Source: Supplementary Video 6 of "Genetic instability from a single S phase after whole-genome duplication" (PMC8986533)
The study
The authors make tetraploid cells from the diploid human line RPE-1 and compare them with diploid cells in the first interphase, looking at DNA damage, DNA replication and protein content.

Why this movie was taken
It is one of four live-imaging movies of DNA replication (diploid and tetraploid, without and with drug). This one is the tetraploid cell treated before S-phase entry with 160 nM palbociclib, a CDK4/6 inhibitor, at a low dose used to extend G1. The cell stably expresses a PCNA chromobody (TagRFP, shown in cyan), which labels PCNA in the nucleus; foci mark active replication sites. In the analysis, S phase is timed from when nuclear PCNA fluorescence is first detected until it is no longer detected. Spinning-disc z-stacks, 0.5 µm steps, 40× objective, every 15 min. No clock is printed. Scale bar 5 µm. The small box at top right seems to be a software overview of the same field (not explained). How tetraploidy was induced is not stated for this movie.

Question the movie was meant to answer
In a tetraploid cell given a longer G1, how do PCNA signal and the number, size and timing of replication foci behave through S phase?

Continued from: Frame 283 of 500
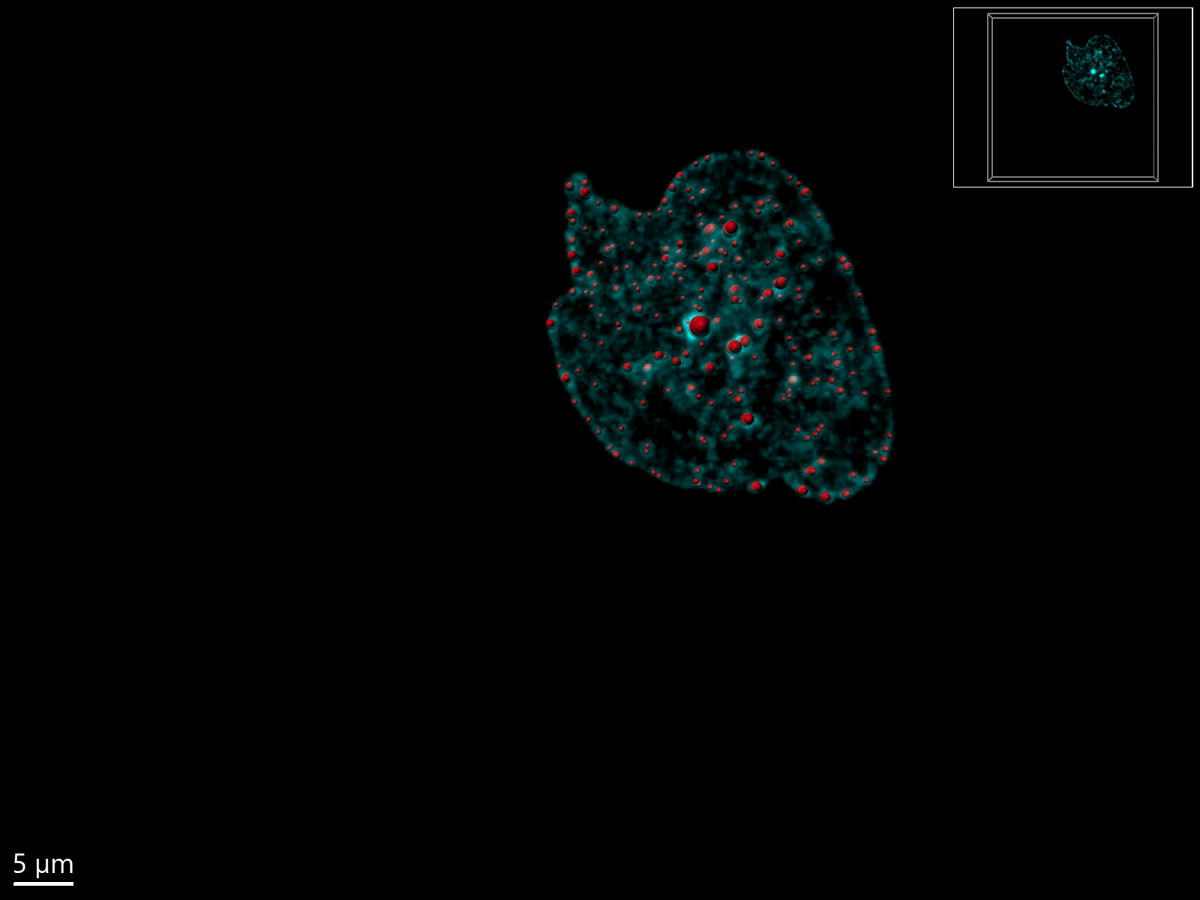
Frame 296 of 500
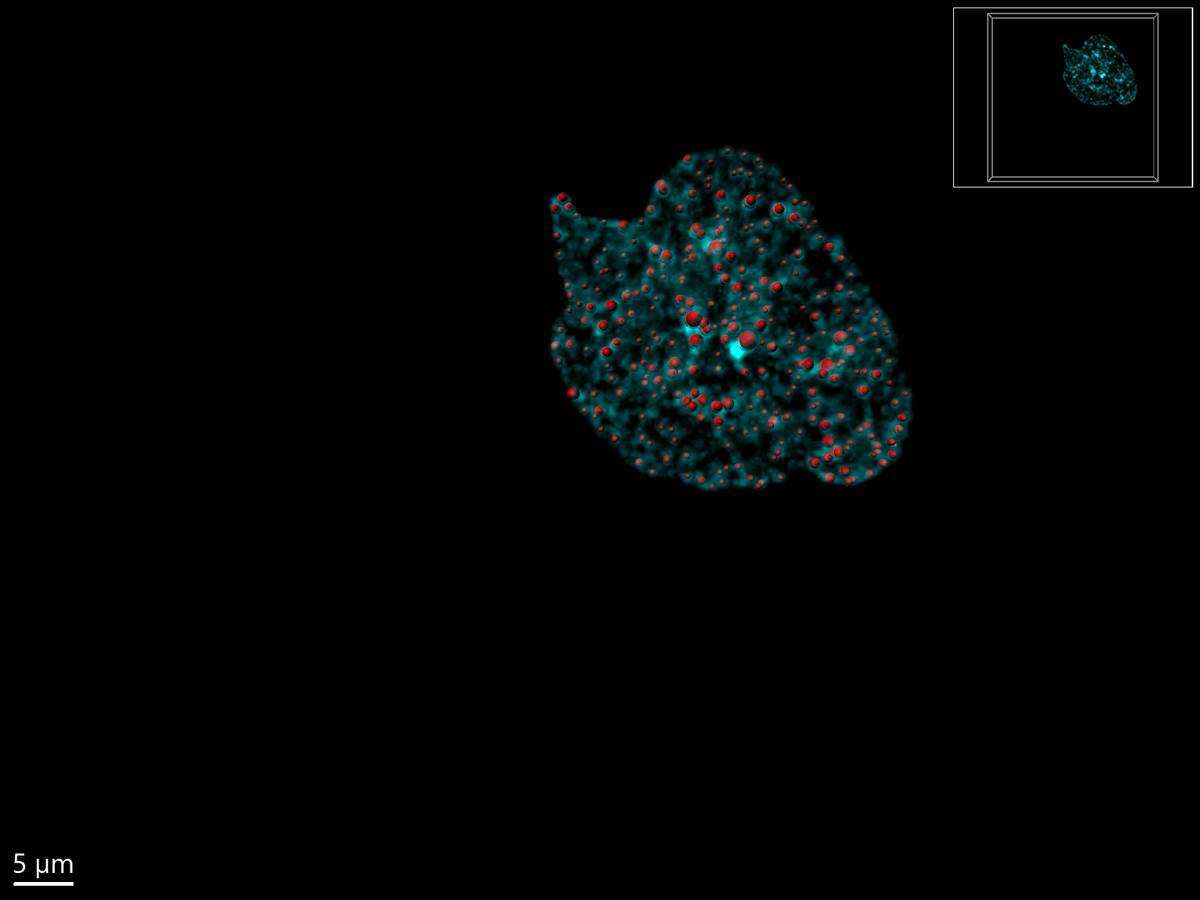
The tetraploid nucleus fires or reveals many additional replication sites at a stage when I expected narrowing to a few large domains. Marked PCNA foci rise by about a third in the first step, to roughly 260, and then hold, while mid-sized ones keep multiplying over both steps. The new foci lie mostly in the interior and the rounded lobe, and the meshwork there thickens into discrete patches. The interior brightens by about a third and the edge hardly at all, so a uniform change in display or exposure does not explain it. Edge foci remain but no longer dominate the outline. Much of the PCNA-poor territory I took for finished domains now carries foci, so it was more likely late-replicating chromatin waiting its turn, or chromatin that has moved in depth.

The largest central focus first breaks into a cluster of detections around a still-bright core, then dims, while its neighbour brightens into the strongest PCNA accumulation. This probably reflects compact domains replicating one after the other, with clamps unloaded from one as forks load in the next. A persistent repair site would not obviously hand over this way, though repair is not excluded. Supporting so many foci alongside bright clusters suggests that replication factors remain plentiful.

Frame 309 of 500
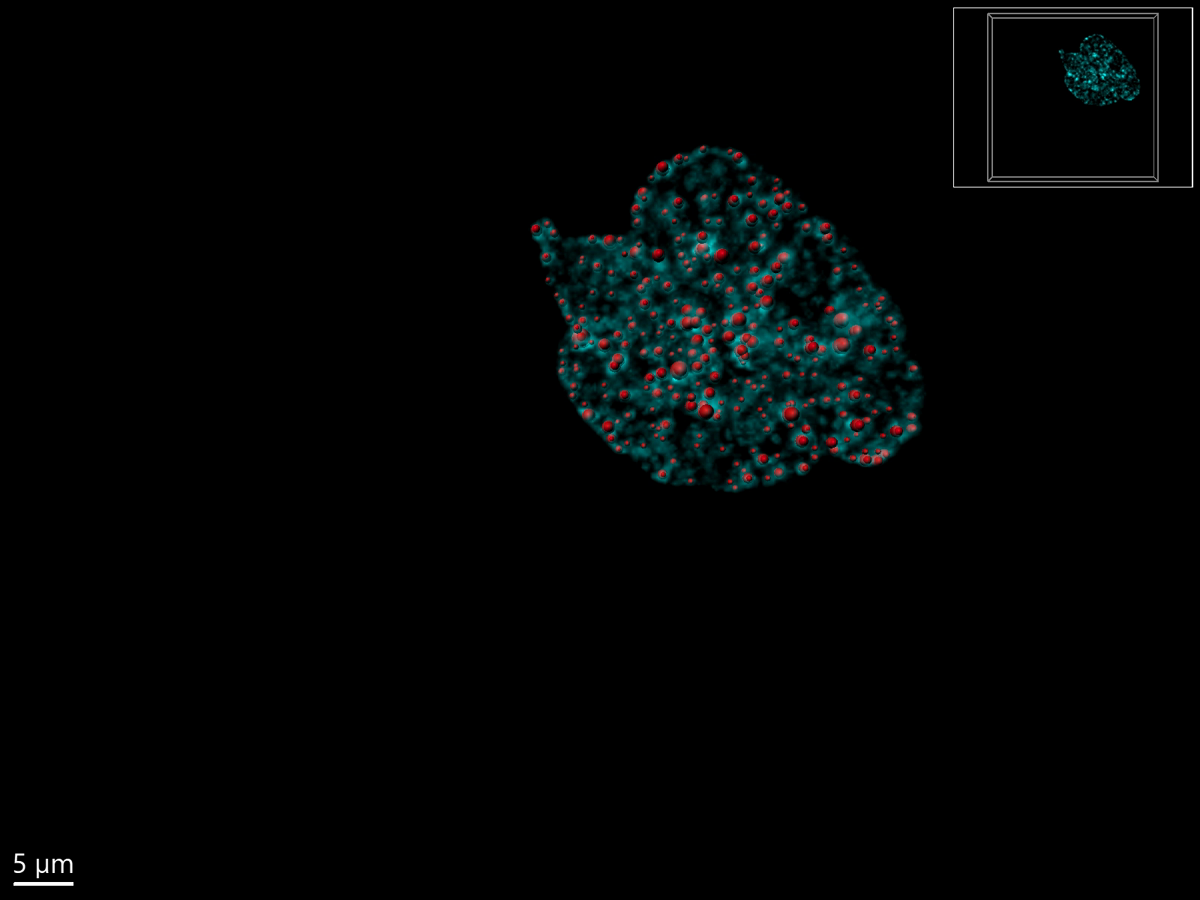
The tetraploid nucleus appears to finish its brightest central replication domain and to spread late-type replication over many mid-sized sites. The strongest PCNA focus falls sharply within one step and then disperses into a small cluster of weaker detections. Its fading neighbour also merges into the surrounding pattern. Such a short life fits a compact domain whose forks finish nearly together, allowing PCNA to be unloaded, and makes a long-lived repair site less likely. No single focus takes over, so my idea of a relay between compact domains holds only loosely. Instead, more moderate foci stand out in the interior.

The meshwork opens into wider PCNA-poor gaps, notably near one flank and inside the upper lobe, where foci now line the margin. Finished domains, or nucleoli coming into view, could explain these gaps. The total number of foci changes little, so the earlier rise is levelling off without a collapse in replication. The nucleus turns slightly but its projected area stays the same, so stretching of the nucleus does not explain the gaps.

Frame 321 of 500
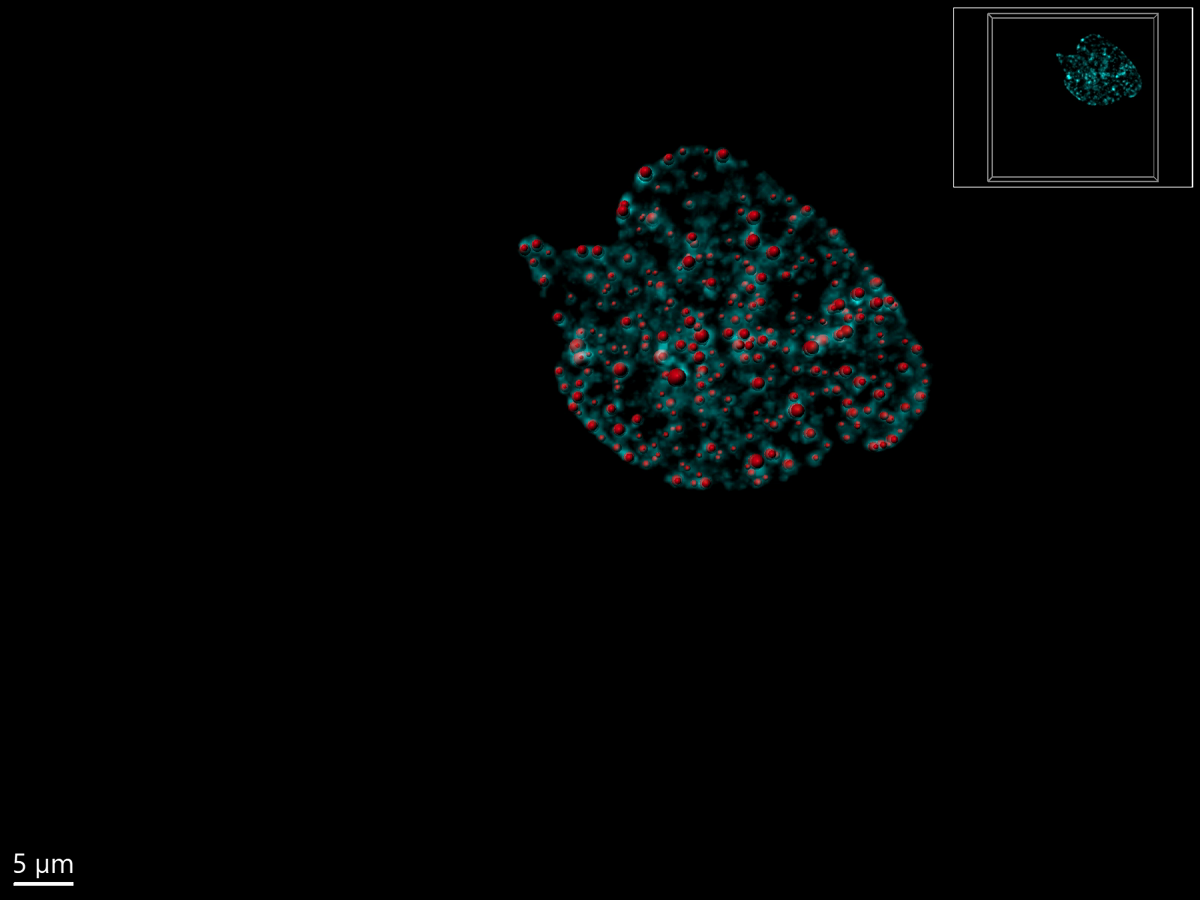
The tetraploid nucleus is moving further into late-type replication, with PCNA leaving much of the diffuse meshwork while many discrete sites stay active. The upper lobe shows this best: its interior largely empties as larger foci remain along its edge, as expected if inner domains have finished while peripheral chromatin is still replicating. PCNA-poor gaps widen elsewhere too, including the persistent one near the flank. PCNA patches border part of that gap, but no complete perinucleolar rim forms.

Centrally, a strong pair of foci builds close to where the dispersed cluster lay, then breaks into small spots. My claim that this domain had finished was therefore premature; neighbouring segments may replicate in succession, or foci may overlap in depth. A focus nearby and a cluster at the opposite margin from the flank gap persist throughout, so slower compact domains, or repair sites, remain possible. Foci are still numerous, arguing against a general collapse of replication, although bleaching may deepen the gaps.

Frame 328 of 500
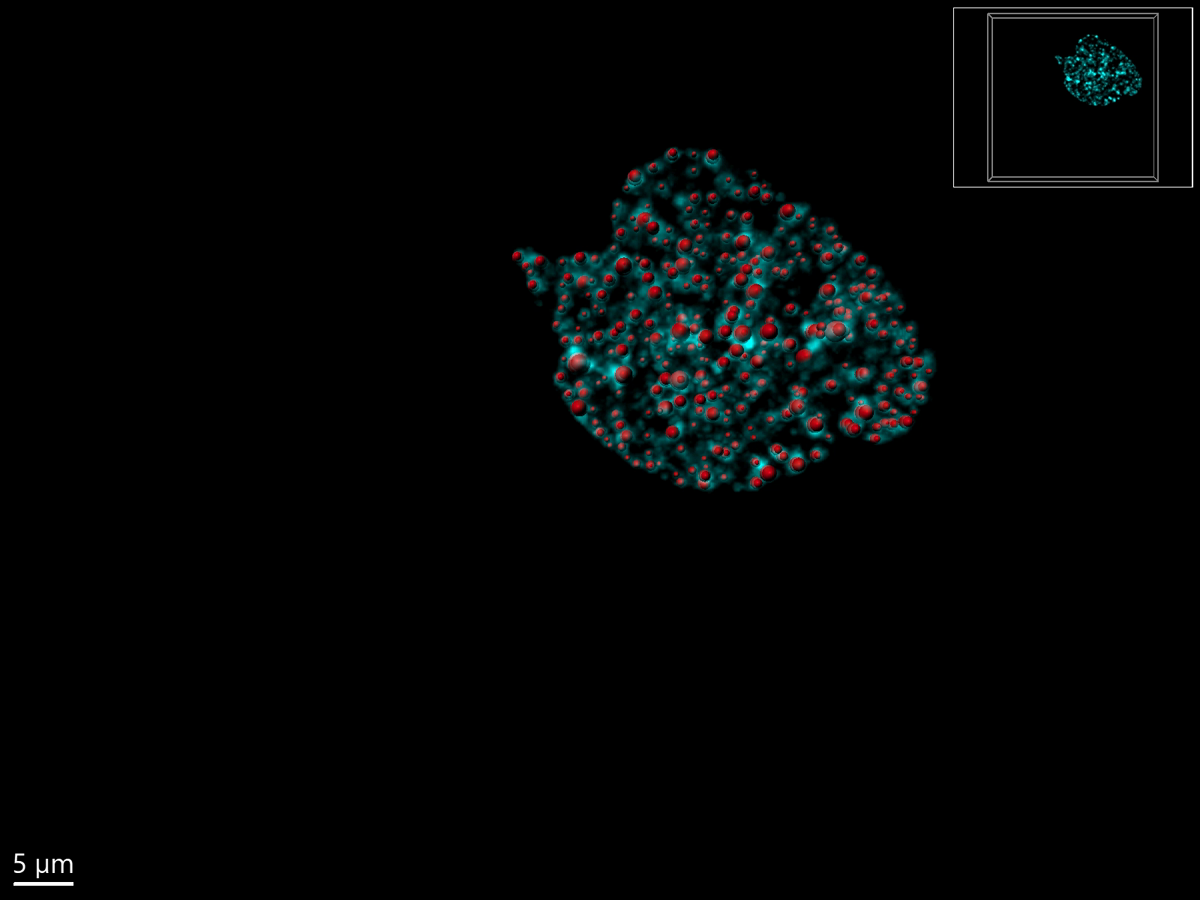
The tetraploid nucleus is concentrating PCNA into more and larger late-type replication domains, while hundreds of smaller sites stay active. Within one step the largest foci about double in number and total marked foci rise from about 245 to 275, as the PCNA around them brightens into compact patches. The territory between them does not darken further. PCNA is therefore gained rather than lost overall, and clamps are probably being loaded where late origins fire close together in compact chromatin.

The strongest accumulations form in several places at once: near the centre, beside the persistent flank gap, and at the opposite margin, where the earlier cluster enlarges and a bright neighbour joins it. Many domains replicating in parallel suggest that replication factors still meet demand. The untreated tetraploid in the companion movie has only about a hundred marked foci at this frame, which is compatible with an effect of the longer G1 but rests on one cell per condition. The upper lobe also regains interior foci, so my reading that its inner domains had finished was premature, unless chromatin moved in depth. The flank gap remains PCNA-poor, consistent with a nucleolus or already replicated chromatin.

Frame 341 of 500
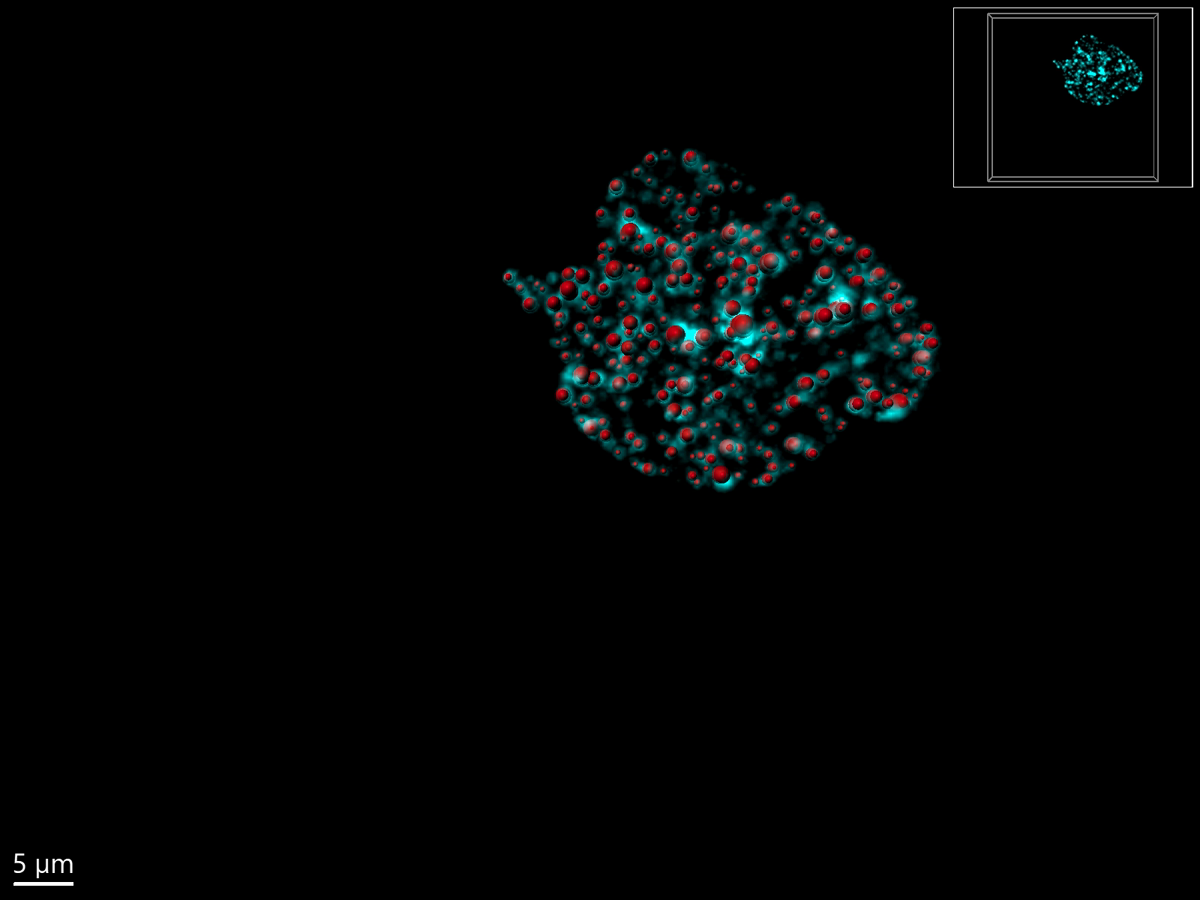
The tetraploid nucleus is probably entering late S phase, as replication contracts from hundreds of dispersed sites toward fewer, brighter domains. Marked PCNA foci fall from about 275 to 227, below the level of their previous dip, mainly through loss of small ones, while the meshwork between them thins and PCNA-poor gaps join up. The fall is modest over the first step and clearer over the second, so it still needs to hold.

PCNA meanwhile intensifies at two central clusters, in a domain beside the flank gap and at several edge sites. Clamps unloaded as most domains finish are probably reloaded where compact chromatin fires many origins together; simple bleaching would not brighten these clusters. The strong cluster at the opposite margin fades, so it looks more like a domain completing replication than a lasting repair site. The upper lobe's interior empties again while its rim keeps foci, suggesting the regained sites were a short, late round. With several large domains still active, replication is narrowing rather than stalling.

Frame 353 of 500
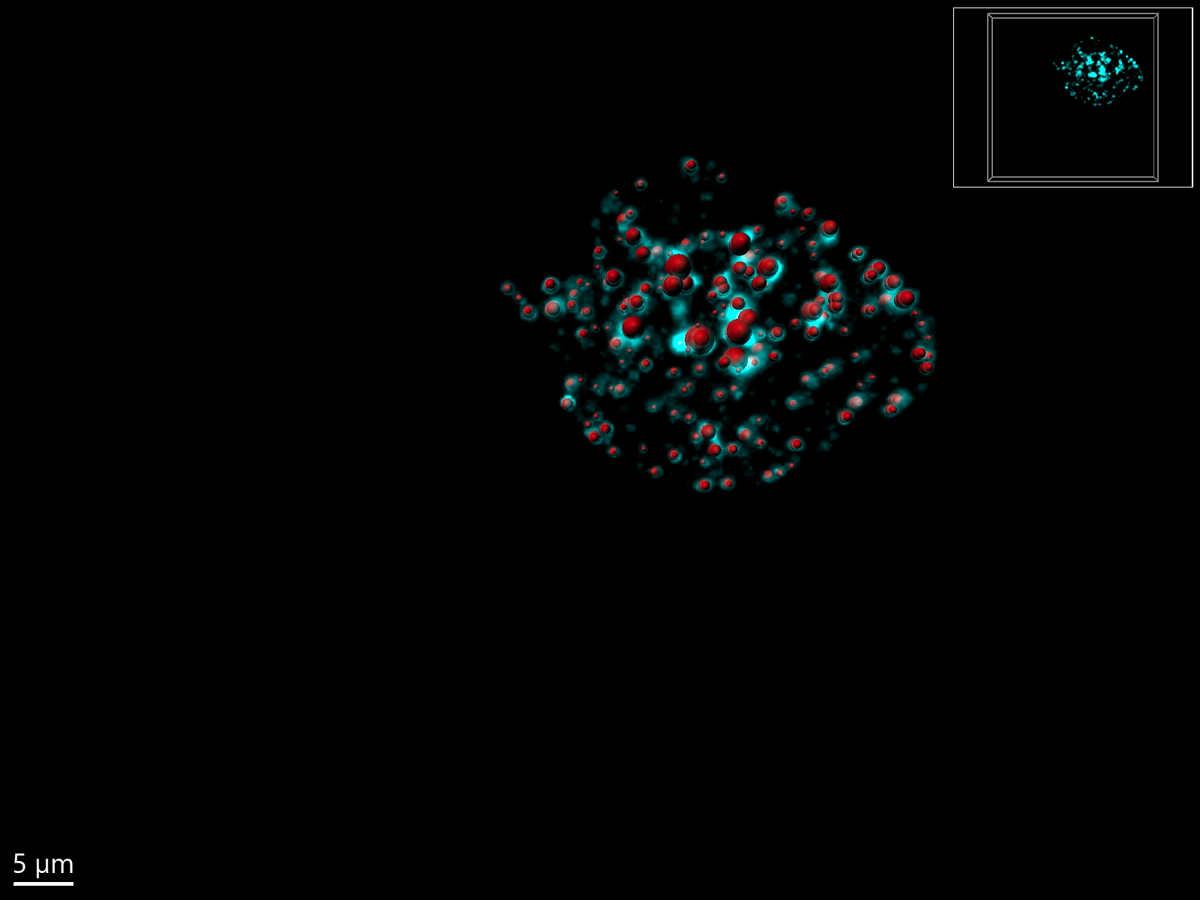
The tetraploid nucleus is now convincingly in late S phase, because the loss of small PCNA foci holds and deepens over both steps while the surviving replication gathers into a few large domains. The upper lobe nearly empties, and much of the edge and the half away from that lobe keeps only small, dim foci, as expected where most chromatin has finished and unloaded its clamps.

The central clusters persist and enlarge, joined in the second step by several big foci toward the upper lobe. Together they partly enclose PCNA-poor gaps, so late-replicating heterochromatin around nucleoli is a plausible identity, though a nucleolar marker would be needed. Their growth amid widespread loss shows that PCNA is being concentrated, not simply bleached. A very bright focus beside the pointed lobe lasts a single time point, and the domain beside the flank gap has dimmed, so the intensification I noted there was short-lived. The long-lived central clusters could still include repair sites.

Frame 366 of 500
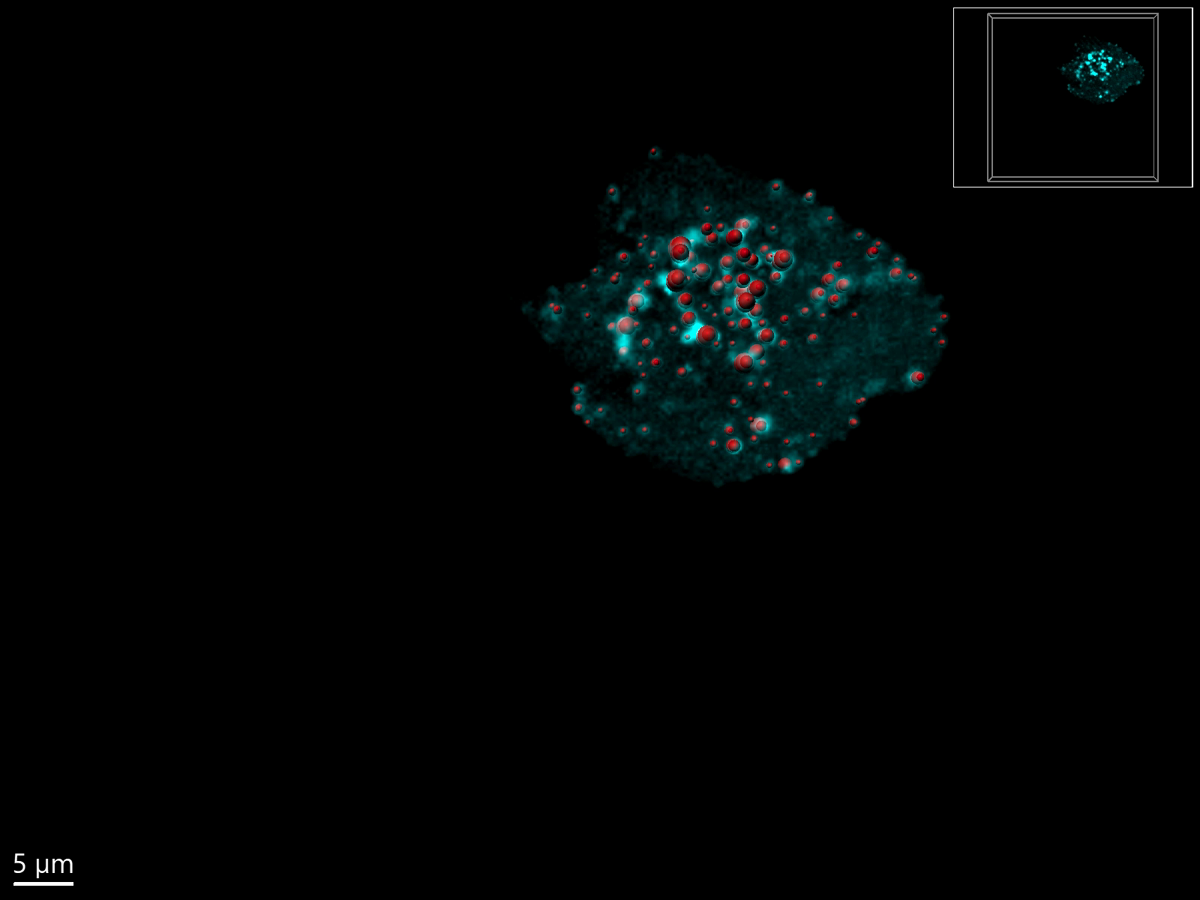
The tetraploid nucleus is nearing the end of S phase, with clamps leaving most chromatin and the remaining replication confined largely to a central group of domains. Small foci first fade across the half away from the upper lobe and along the edge. In the second step many surviving foci shrink, and a faint, even PCNA haze abruptly fills the nucleus, including the nearly focus-free upper lobe. Unloading from finished forks should return PCNA to the nucleoplasmic pool, so haze rising as foci fall fits that exchange and argues against bleaching, although display rescaling could exaggerate it.

The central foci still surround dark gaps that the haze does not fill. Their exclusion of unbound PCNA strengthens the nucleolus reading and makes late perinucleolar heterochromatin more likely. A very bright central focus appears and vanishes between time points, while an elongated accumulation brightens on the pointed-lobe side of the group. Replication is therefore still active there, and some persistent clusters could yet be repair sites.

